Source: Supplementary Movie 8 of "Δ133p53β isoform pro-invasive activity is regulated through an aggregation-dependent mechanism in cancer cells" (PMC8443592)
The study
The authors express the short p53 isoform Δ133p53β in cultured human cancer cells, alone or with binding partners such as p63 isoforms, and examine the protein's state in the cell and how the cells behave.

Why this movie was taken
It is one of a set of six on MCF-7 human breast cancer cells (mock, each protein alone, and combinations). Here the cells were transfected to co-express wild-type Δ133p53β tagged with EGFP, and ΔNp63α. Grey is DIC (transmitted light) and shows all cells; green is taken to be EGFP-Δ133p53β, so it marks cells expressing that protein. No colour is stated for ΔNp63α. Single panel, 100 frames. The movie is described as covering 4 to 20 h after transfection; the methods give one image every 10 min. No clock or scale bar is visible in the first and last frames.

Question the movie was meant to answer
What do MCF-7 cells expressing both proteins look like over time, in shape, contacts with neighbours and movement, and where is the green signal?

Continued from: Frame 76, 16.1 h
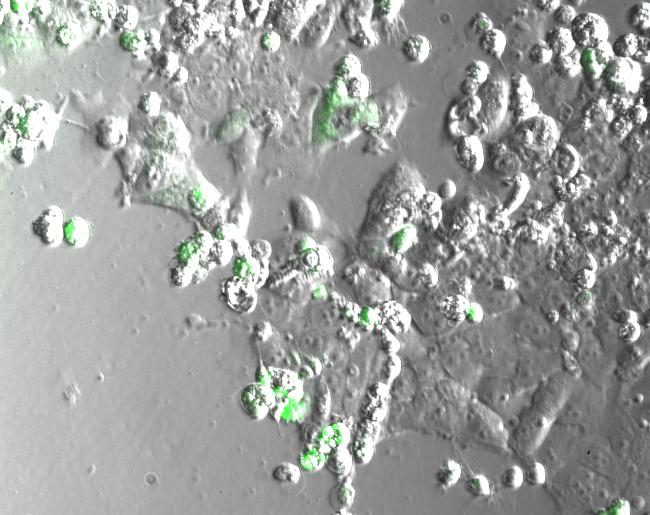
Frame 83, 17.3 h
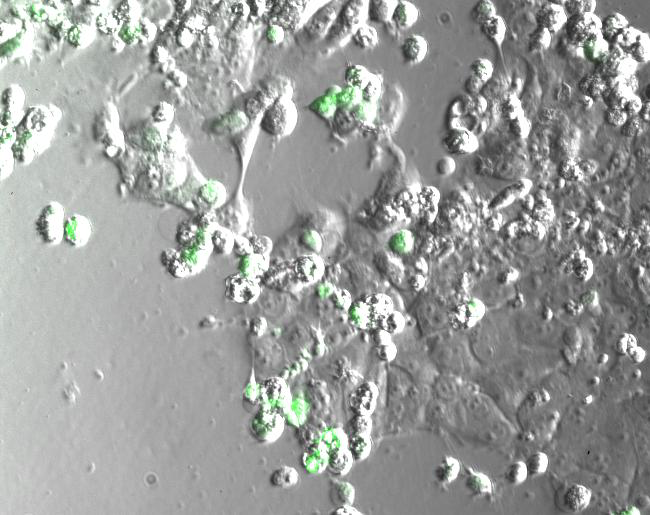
Contraction now pulls the upper island into separate clumps joined by stretched tethers, while other cells recover their spreading. Cells next to the faint positive cell draw inward from 16.4 h; by 17.1 h one has rounded smoothly, possibly entering mitosis, and a thick, taut-looking cord spans newly exposed substrate. The arch of EGFP-Δ133p53β shrinks into compact lobes. The granular body beside the crescent cell collapses into refractile lobes but keeps a thin, curved link to the arch group. The crescent cell rounds up and its signal fills a disc; the nucleus can no longer be resolved, so this does not show nuclear entry.

Rounding remains reversible in EGFP-negative cells: the capsule below the island flattens by 16.9 h, arguing against simple detachment. In the lower right sheet, a thickened cell rounds at 16.4-16.6 h, breaks into bright bodies at 16.8 h and is a flat pair by 17.1 h, probably a division. The thickened cells in the right-hand sheet also become low again, probably by re-spreading, although lysis is possible.

Near the lower tip, the beaded cord breaks, and a flat positive cell gives way to a string of positive beads by 16.6 h, suggesting that a stretched process is fragmenting.

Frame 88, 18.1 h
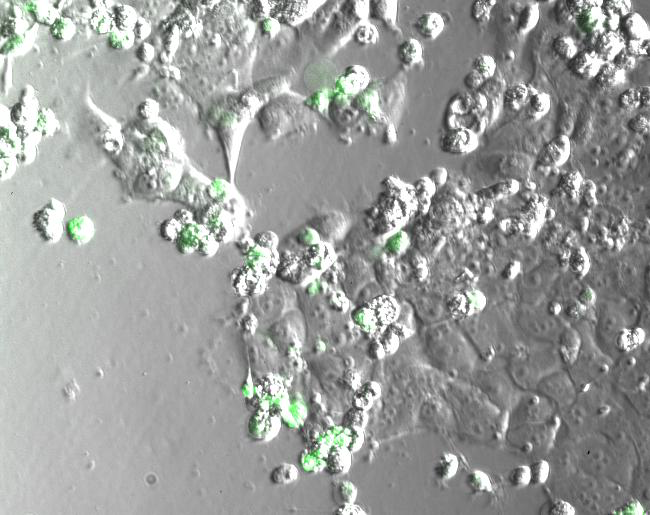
Mitosis and re-spreading now work against contraction in the upper island. The smooth EGFP-negative sphere beside the faint positive cell becomes two round bodies at 17.7 h and flattens onto bare substrate by 17.9-18.1 h, so it was dividing. The cord below the faint positive cell shortens into a broad funnel. The curved link from the arch-bearing group to the granular body is gone by 17.4 h; the granular body stays compact, while cells beneath the EGFP-Δ133p53β lobes flatten by 18.1 h.

A dim, evenly filled EGFP balloon swells from the arch group from about 17.4 h. It probably holds dilute cytosol inside a membrane blister, so part of Δ133p53β is soluble; early lysis is likely but unproven. In the isolated pair beyond the margin, signal shows across more of the round positive body from 17.7 h as its bright transmitted-light flank fades, so this is probably unmasking rather than protein moving.

In the right-hand sheet, an EGFP-negative, beaded body shortens into two round ones, and a low granular neighbour rounds abruptly after 17.9 h. That favours its being alive rather than lysed.

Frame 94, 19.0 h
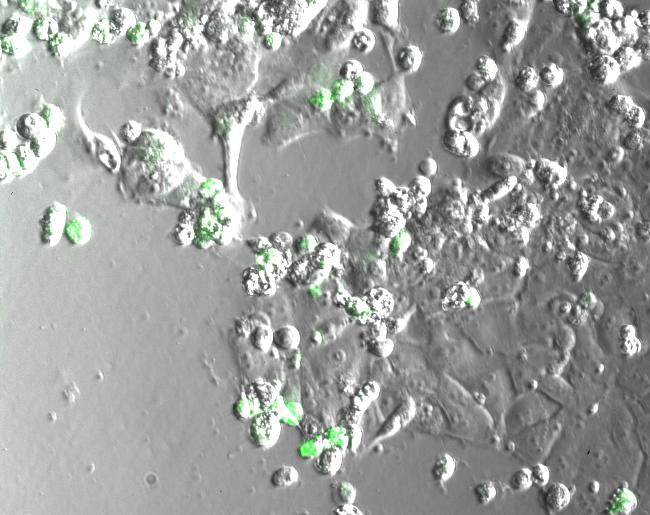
At least some MCF-7 cells are still dividing late in the movie. In the lower island, an EGFP-negative flat cell becomes a smooth sphere by 18.5 h and two similar round bodies by 19.0 h. The short, bleb-free rounding fits mitosis, although no metaphase is resolved.

Adhesion keeps switching. Beneath the EGFP-Δ133p53β lobes of the arch group, cells spread a broad, curved margin over bare substrate, while the funnel stays stretched. The EGFP balloon loses its round outline and leaves a diffuse haze, so it has probably collapsed or leaked; with the cells below still spreading, this does not show that the whole group lysed. At the island's lower edge, an EGFP-negative sheet retracts after 18.7 h into a spindle-shaped cell on exposed substrate. In the right-hand sheet, a low cell thickens into a rod by 18.4 h and flattens away by 19.0 h, probably by re-spreading, while its rounded neighbour turns rough and blebby.

Positive cells mostly remain clustered, still without sustained migration or clear nuclear accumulation.

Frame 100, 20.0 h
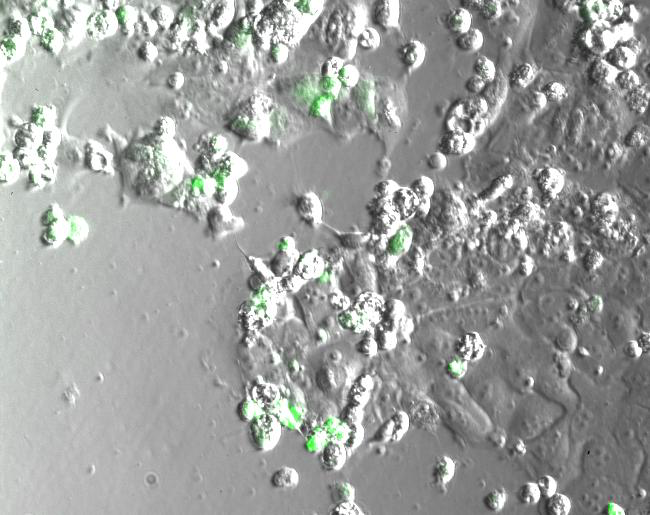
The cells keep the same balance of tension and adhesion to the end. The stretched funnel thickens and shortens, then parts between 19.7 and 19.8 h; one end recoils to the faint positive cell in the upper island and the other into the left-margin clump, as expected when a loaded tether fails. At least one of the two round bodies in the lower island flattens by 19.4-19.5 h, which supports late division in EGFP-negative cells; the other's fate is obscured by granular bodies.

In the arch group, the diffuse EGFP-Δ133p53β persists and brightens over spread cells. Leaked protein would disperse quickly, so my collapsed-or-leaking balloon reading is weakened; this is probably cytoplasm in living, re-spread cells. In the flat neighbour formed by the 17.7 h division, a faint oval strengthens between 19.0 and 19.4 h, possibly nuclear. An EGFP-negative cell can thus divide and its progeny become positive; plasmids are known to enter nuclei as they re-form after mitosis (PMC8776997).

Across the gap, an EGFP-negative edge cell rounds, then moves onto bare substrate by 19.8-20.0 h, trailing a thin tether. This is the clearest individual departure here, but it is brief and not linked to detectable Δ133p53β. A positive pair in the right-hand sheet shifts abruptly after 19.7 h, probably passively.

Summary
MCF-7 cells begin as mostly flat, cohesive epithelial islands, some already rounded, with EGFP-Δ133p53β in a small minority (4.0 h). Detectable protein rises about sixfold by 7 h, then levels off and slowly falls, although single cells still turn positive and some later brightening probably reflects thickening. Cell shape follows a shifting balance between cortical tension and adhesion. From about 8 h, many positive and negative cells contract, bleb or draw out retraction fibres, and several re-spread. Overall, rounded clumps and exposed substrate increase. In the upper island, contraction leaves clumps joined by stretched tethers (17.3 h), one of which parts at 19.7-19.8 h. Some cells probably die by swelling or blebbing, but no death marker is present. EGFP-negative cells divide at 6.9, 7.7, 9.7, 13.5, 17.7 and about 19.0 h, and probably at 16.8 h. Large flat areas survive at 20.0 h, so the sheet loosens unevenly rather than scattering as single migratory cells.

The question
The movie answers this partly. EGFP-Δ133p53β-positive cells are mostly rounded, contracted or clustered, with a few flat ones (8.7, 12.2, 20.0 h). They often keep contact with neighbours or hang on by thin fibres, and none shows sustained migration. Location varies: the crescent cell holds protein in its cytoplasm beside a dark nucleus (clearest 4.3-10 h), the arch group's signal skirts a probable nucleus (12.9-16.1 h), and a few flat cells carry possible nuclear ovals (10.6, 19.4 h). In refractile rounded cells, bright transmitted light hides signal, so compartments cannot be resolved. ΔNp63α is invisible, so co-expression in any cell is assumed. In the companion movies, mock cells stay a cohesive, spreading sheet, ΔNp63α-alone cells stay largely cohesive with some late rounding, and many positive cells with Δ133p53β alone also round at the margin. Rounding of positive cells is therefore not peculiar to co-expression, but these are single fields, and this one started with more rounded cells.

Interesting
First, neighbouring cells seem to place Δ133p53β differently: one shows a dark nucleus for about six hours. Misfolding, cytosolic retention or partner dose could explain this; in other cells, overexpressed Δ133p53β aggregates once chaperones are overloaded, and it co-aggregates with ΔNp63α (PMC12422735). I am fairly confident of the exclusion, less so that no overlapping cell contributes, and not of its cause. Tagged ΔNp63α, a nuclear dye and confocal imaging would test it.

Second, every division I could confirm was in EGFP-negative cells, yet one daughter region turned faintly positive within two hours of its 17.7 h division. Expression may block the cycle, but cells may instead gain expression after mitosis, when plasmids enter re-forming nuclei (PMC8776997). One positive cell also became two bodies at 8.4 h, so confidence is low. A FUCCI reporter, compared with EGFP alone, would test this.

Third, contraction is often reversible and neighbours are mechanically linked: a flat cell below the upper island retracts and re-spreads repeatedly (12.2-16.9 h), and a failed tether recoils (19.8 h). Reversibility is clear; that tension spreads contraction between cells is a guess. Laser-cutting tethers, or inhibiting ROCK alongside a caspase reporter, would separate tension from death.

